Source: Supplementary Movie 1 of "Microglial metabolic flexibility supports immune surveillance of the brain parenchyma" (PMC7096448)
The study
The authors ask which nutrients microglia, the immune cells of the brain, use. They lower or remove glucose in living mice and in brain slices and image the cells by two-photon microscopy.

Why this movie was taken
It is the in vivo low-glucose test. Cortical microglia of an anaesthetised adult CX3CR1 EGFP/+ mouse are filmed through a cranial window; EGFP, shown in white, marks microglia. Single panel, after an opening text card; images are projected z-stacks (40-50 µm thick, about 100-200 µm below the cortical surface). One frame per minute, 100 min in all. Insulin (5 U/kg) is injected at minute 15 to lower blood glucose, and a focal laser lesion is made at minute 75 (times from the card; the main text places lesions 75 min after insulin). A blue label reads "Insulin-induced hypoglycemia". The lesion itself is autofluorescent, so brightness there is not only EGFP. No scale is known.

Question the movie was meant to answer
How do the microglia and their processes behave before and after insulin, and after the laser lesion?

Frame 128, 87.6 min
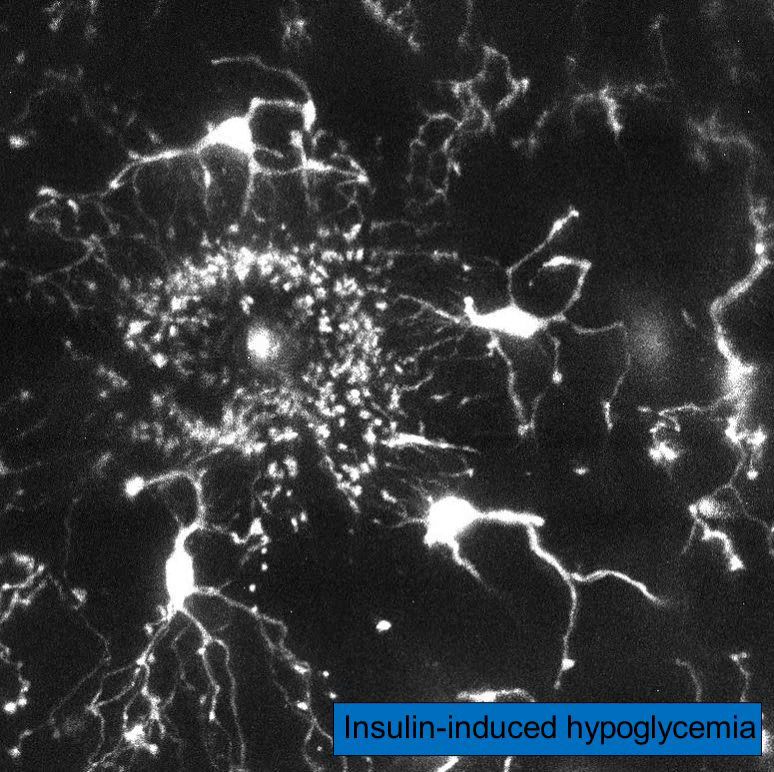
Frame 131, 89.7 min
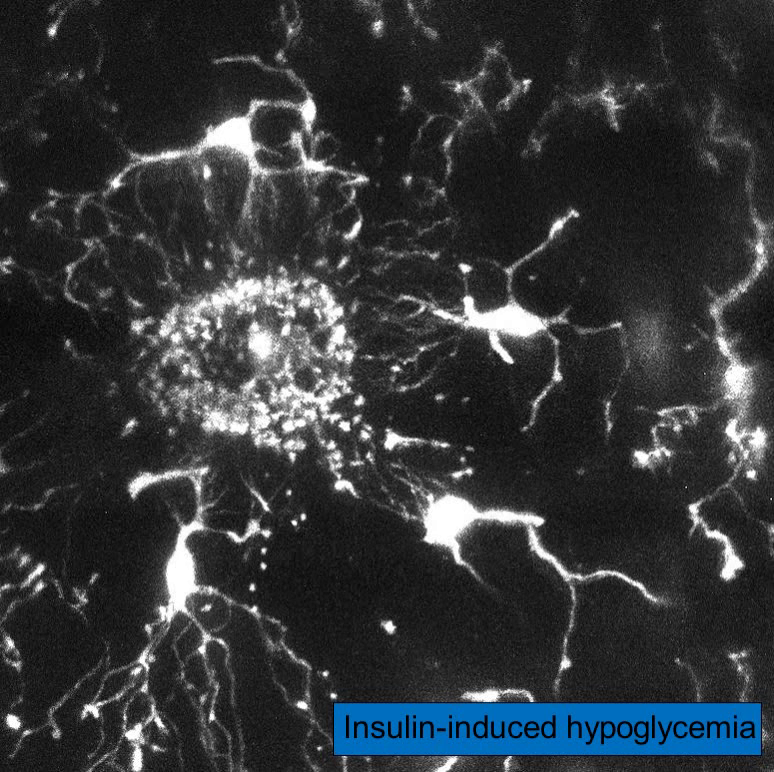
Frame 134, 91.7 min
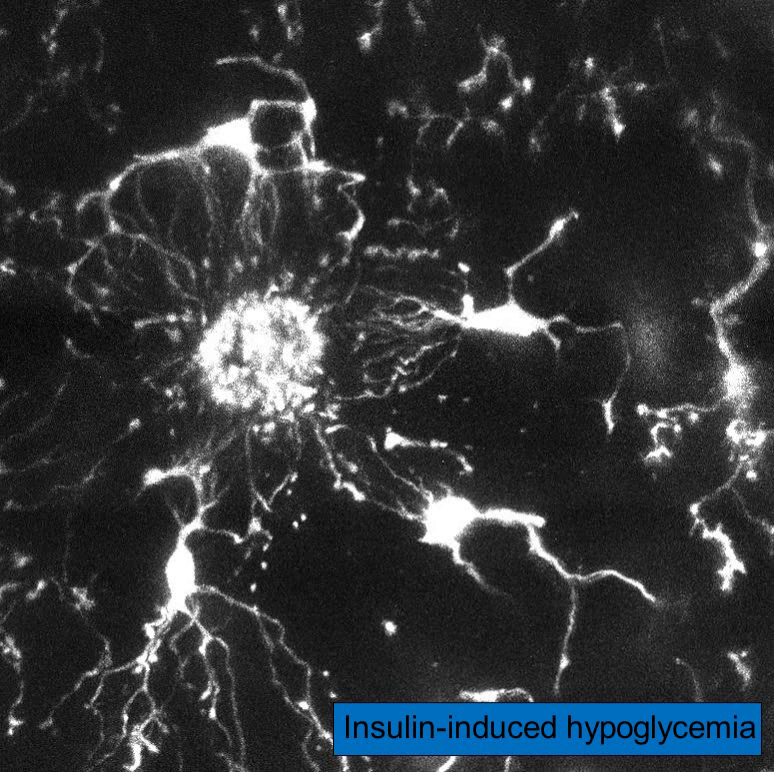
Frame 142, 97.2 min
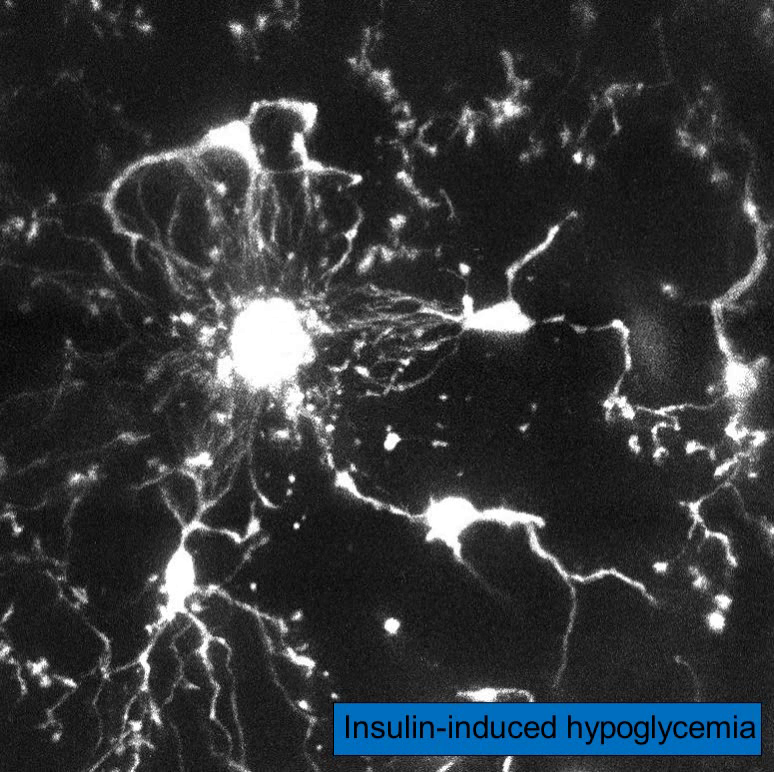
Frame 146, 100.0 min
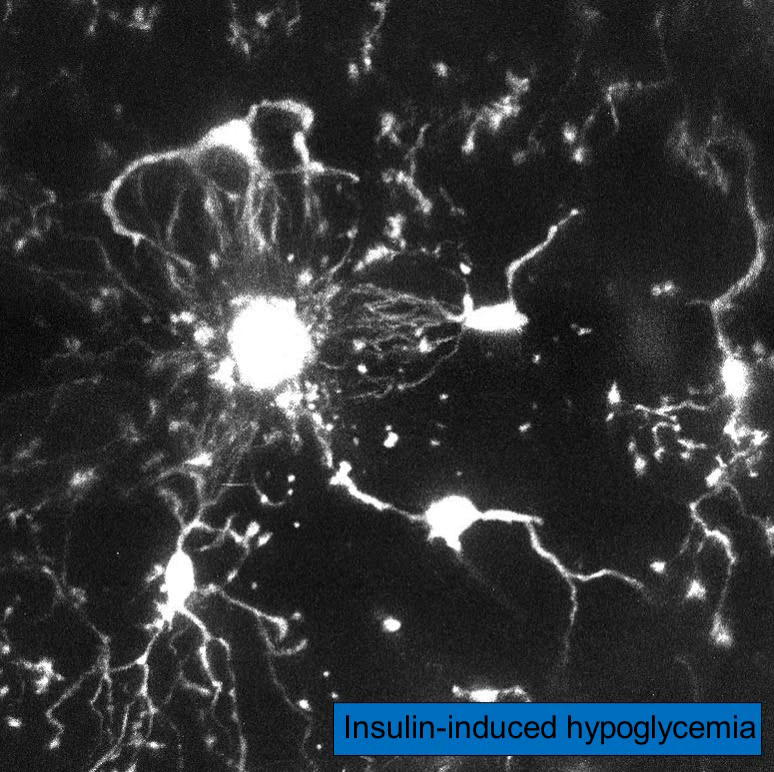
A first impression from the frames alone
A fan of fine tethers reduces to one thick process as the cap compacts. Several fine shafts leave this soma toward the lesion at 128-134. By 137 most are gone and one process remains, which thickens up to a swelling that hardly moves from about 133 to 146. The upper-left and upper central cells keep many shafts through the same compaction, so the pruning is cell-specific. Either the shafts bundle into one, or most withdraw or break. If they break, their tips would be left inside the cap (inference), so the cap could contain material no longer joined to living cells. The timing overlaps with loss of the stalled bulb's tail.

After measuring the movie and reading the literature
One microglial cell keeps one strand of many
After a tiny laser wound in mouse brain, one of four nearby immune cells counted lost all but one of the fine strands it had sent toward the wound, at least one by visible withdrawal, while its last strand ran to an older process that may belong to a neighbour.

When brain tissue is wounded, nearby microglia send fine processes to it, and their tips gather as a cap. The first reader saw one cell, lower centre, go from a fan of strands to one thick process.

What could not be tested comes first. All cells carry one label and the cap is saturated, so nobody can tell from this movie whose tips are in the cap or whether any are detached.

The thinning is real, in 1 of 4 cells. Around the soma, strands fall from 4.8 to 1.5, mostly over frames 134-138; the upper central and upper-left cells do not fall. A second count centred on the lesion, with the lower-left cell added, agrees: 5.6 to 3.0 here, no fall in the other three. That count leaves 2-3 peaks, since stranded beads are included. Single strands of the upper central cell also come and go, so what is special is the net loss.

The strands do not slide together. One strand could be measured: it loses its outer part within a minute, then its stub shortens into the soma over about six minutes, at all six thresholds. This is withdrawal, perhaps after a break. Two beads left outside the cap fit a break without proving it. The other strands were too faint to follow. A small drop in soma area and sharpness leaves some room for a change of depth, though neighbours keep equally fine strands.

One part of the first reading needs correcting. The 'swelling' is the drawn-up lower end of a process present since frame 78, continuous through the lesion; the strand reaches it at about 131. The final tether is thus probably a join of two structures, possibly of two cells (inference). Thickening of the strand is uneven, and most of it came before the others vanished, which speaks against bundling.

Other movies give no repeat. In the one with a compact cap, 0 of 4 sectors collapse, though one declines modestly. Nothing here links the event to low glucose.

The source paper prints this field in Fig. 2j but measures only convergence; its Supplementary Information legends show no lesion imaging. The nearest paper, PMC13476746, describes a leading process forming while others retract, within hours of a laser lesion. This looks like an early, possibly transient case of the same kind, since the soma did not migrate. What remains new is small: minute-scale timing, and a kept strand that meets an older process, in one cell.

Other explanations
1. Some shafts break and tips stay behind. For: abrupt loss of the distal part, stub recoil, two stranded beads; round beads also persist where a lower-left-cell branch broke up at 123-124. Against: sub-threshold links cannot be excluded; nothing in the cap can be assigned. 0.35, overlapping the best reading.
2. Bundling into one shaft. For: retained shaft gains signal. Against: fixed lanes, stub shortening, most widening before the loss. 0.1.
3. Shafts leave the imaged depth or dim out. For: projection; this cell's soma area and far-process sharpness decline slightly. Against: neighbours' counts hold or rise, drift under 1 px, progressive stub shortening. 0.15.
4. The final tether joins two cells. For: its outer part and swelling come from a process present since frame 78. Against: ownership unproven; the two touch in projection only, and may lie at different depths. 0.6 that the outer part began as another cell's process.

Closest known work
PMC13476746 (opened at passages), nearest: after cortical laser lesion in vivo, migrating microglia 'form a leading process while simultaneously retracting the other processes' in the first hours; sessile cells stay branched. Same: laser lesion in cortex, one process kept, only some cells. Differs: hours and soma migration; here 12-16 min, soma shift about 4 px and away from the lesion. Left as new: the minute-scale timing and the retained strand meeting an older process, in one cell.
PMC9674339 (opened): zebrafish microglia engulf by one branch at a time, chosen with the centrosome. Same: one branch favoured. Differs: phagocytosis in larval fish.
PMC6916289 (opened): convergence kinetics after laser ablation; no shaft loss in passages read.
PMC4424843 (opened): bulbous endings move to laser injury; no shaft loss in passages read.
PMC6513965 (opened): searched words gave no match.

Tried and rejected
First upper-central arcs were misplaced and gave false zeros; redone. A 'middle' shaft was too faint to follow, so only one shaft's exit is measured. At thresholds of 65 or less the same path counts as unbroken to 97 px in frame 132, because other bulbs lie on it; stub lengths before 135 are therefore not used. Signal transfer to soma or cap cannot be tested (saturation). Bundling tested by angular drift and not seen. Searches for microglial process breakage found nothing relevant.

